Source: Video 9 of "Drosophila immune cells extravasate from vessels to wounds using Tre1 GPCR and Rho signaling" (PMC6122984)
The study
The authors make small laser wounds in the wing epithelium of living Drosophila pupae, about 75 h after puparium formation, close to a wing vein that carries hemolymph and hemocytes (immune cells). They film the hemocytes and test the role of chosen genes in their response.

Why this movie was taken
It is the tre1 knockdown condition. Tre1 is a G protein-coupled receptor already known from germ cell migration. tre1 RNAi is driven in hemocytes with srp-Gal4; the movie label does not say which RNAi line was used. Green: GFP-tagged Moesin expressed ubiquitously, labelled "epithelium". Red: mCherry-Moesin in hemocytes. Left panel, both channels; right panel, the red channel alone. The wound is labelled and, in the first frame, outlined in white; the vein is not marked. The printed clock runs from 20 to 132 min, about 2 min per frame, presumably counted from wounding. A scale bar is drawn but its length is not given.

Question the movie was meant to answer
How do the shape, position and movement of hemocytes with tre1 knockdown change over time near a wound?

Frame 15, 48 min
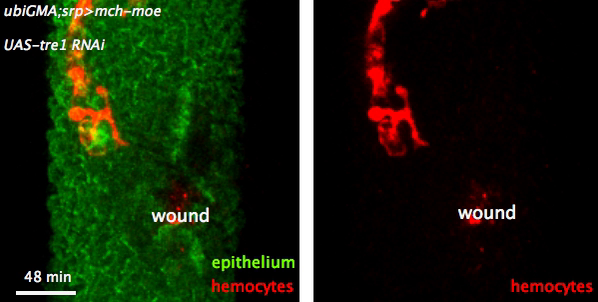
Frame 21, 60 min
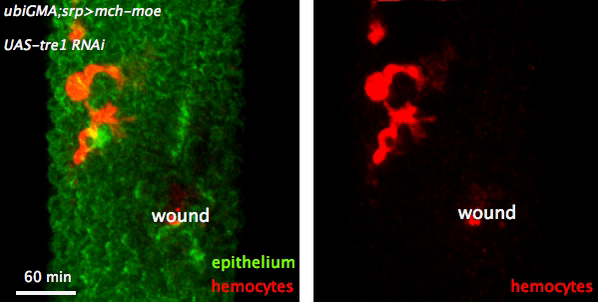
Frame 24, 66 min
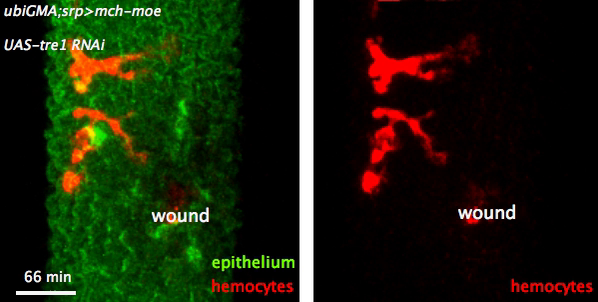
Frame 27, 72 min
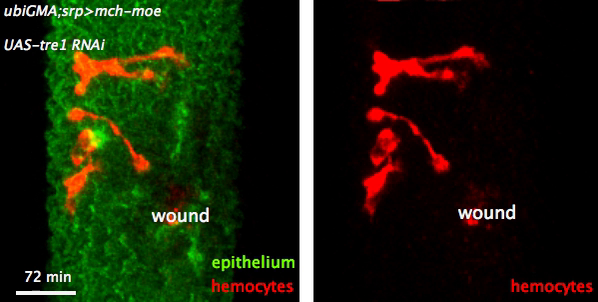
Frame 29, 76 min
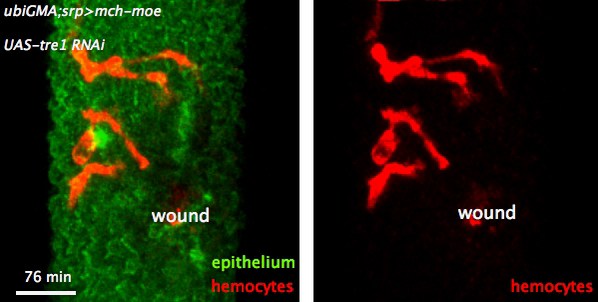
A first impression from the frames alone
Hemocyte bulk flows back into the file after apparent partial exit. The first hemocyte drains its body outward at 38-44 min. A branch then grows back, and by 52 min a large rounded body sits in the file while the wound-directed spike is gone. Its rear swells back again at 78-82 min. Apparent exit is therefore reversible and resembles reverse transmigration of vertebrate leukocytes. Unstable front-rear polarity would explain it, because neither end would stay committed. Fusion of signal with a newcomer in the file is the main alternative.

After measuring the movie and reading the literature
Fly immune cells partly reverse their vein exit
In one wounded fly wing with reduced Tre1, one of three immune cells leaving a vein pulled nearly all its visible substance back within about 12 minutes and then tried again, and another pulled its tail out of the vein and then appeared to grow it back in.

No test here shows that Tre1 loss is the cause: there is one knockdown movie, three exiting hemocytes, and no marker for nucleus or vein wall.

In one of those three cells the withdrawal is plain. Between clock 34 and 44 min it sends an arm out and most of its bright substance follows. With the wall placed from the dashed line in Fig. 4D, the share of its area beyond the wall rises from 0.22 to 0.74, falls to 0.02 by frame 19, and returns to 0.34 at frame 21. The direction survives three thresholds and five wall positions, and the file gains signal as the outside loses it.

Two parts of the first reader's account fail. The large rounded body at 50-52 min is another hemocyte arriving from above, which then sends out its own arm. The second swelling at 78-82 min is about 10%, in a window shared with a third cell. The cell also never fully left: a file-side branch is present from frame 8-9 and over a quarter of its bright area was still in the file at the peak. The simplest reading is an aborted attempt by a tethered cell.

The other two cells were then checked. The upper one fluctuates without clear reversal. The lower one does something else. Its link to the file falls to background at frames 41-42, and a projection then advances leftward over frames 43-47 and reaches the file. This looks like a tail that left the vein and grew back. A tether too thin to see that refilled is a serious alternative, and the later bulb in the file may belong to an arriving cell. It does mean that a rear anchor that is never released cannot be assumed for all these cells, and it gives some weight to the reader's unstable polarity.

The one control cell measured (Video 6) exits with small dips, although its rear also refills once. Video 7 shows late return of whole control cells. Most control attempts fail too, so this control does not establish a difference.

The paper reports reverse transmigration in controls, and prolonged probing, failed exits and retained tails after tre1 RNAi. It shows neither the out-and-back nor the apparent tail regrowth. Neutrophils lacking the orthologue GPR84 are already known to probe, retract and abort. This is best filed as a fly example of that behaviour. Counting reversals per attempt with nuclear and wall markers, in control and knockdown, would settle it.

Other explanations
1) Newcomer overlap only. True of the large body at y about 80; cannot explain the arm's loss or the separate knob. As sole explanation 7%.
2) True reverse transmigration of a wholly exited first cell. Against: 28% file-side at peak and a file-side branch throughout. 5%.
3) Ordinary probing and retraction, independent of Tre1. One control cell shows only small dips, but only 31% of control attempts succeed. Not excluded as the cause: about 50%; same mechanics as the best explanation.
4) Unstable front-rear polarity, the reader's idea. For: side branch at f12-15, and the third cell's rear growing back toward the vein. Against: the first cell's wound-directed front reforms at once; no polarity marker. 30%, overlaps with the best explanation.
5) Focus or projection artefact. First cell 5% (smooth tip retreat with matching file gain). Third cell 30%: a tether too thin or out of the stack at f41-42 could refill and look like regrowth.
6) The ring is a different hemocyte receiving overlap. It grows from the first cell's file-side branch, but no membrane or nuclear label: 20%.
7) Third cell's projection joins a leftover fragment or another hemocyte. A small ball stays in the file at f40-46 and touches a cell below at f41-43; the file bulb's jump from 338 to 676 px at f53-54 may be an arriving cell, so return of its bulk is not claimed.

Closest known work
PMC13694715 (EMBO Rep 2026; opened, checks, passages only): nearest. Gpr84-/- mouse neutrophils (GPR84 is the Tre1 orthologue) show hesitancy, repetitive probing and retracting of the cell body, and aborted crossing of the pericyte layer; Tre1-deficient hemocytes keep lagging tails with little active Rho1. Same: oscillating, aborted exit on loss of this receptor family. Differs: in the passages read, oscillation is scored in mouse, not in fly hemocytes. Left as new: 1 fly cell with near-total withdrawal, and 1 whose tail seems to leave and then regrow into the vein.
PMC6122984 (source; opened): failed exits and control reverse transmigration; neither event above is described.
PMC4504024 (opened) and PMC7190919 (opened): neutrophil reverse transendothelial migration in mouse, the latter including return from junctions or the sub-endothelial space to the lumen. Same: partial exit reversed. Differs: vertebrate venules.
PMC10431918, PMC4848558, PMC7479147: abstracts seen only.

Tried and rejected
Column sums without separating cells mixed newcomer and first cell. Green texture gave no clear vein edge. The Video 6 tip measure in a check was contaminated by a label; a check replaced it. The second swelling at 78-82 min was not supported. The dark ring centre could not be told from nucleus, vacuole or fold. My earlier claim that the rear anchor is never released was dropped as a general statement after the third cell was measured. Return of the third cell's bulk at f53-57 was not claimed because a newcomer may supply it.

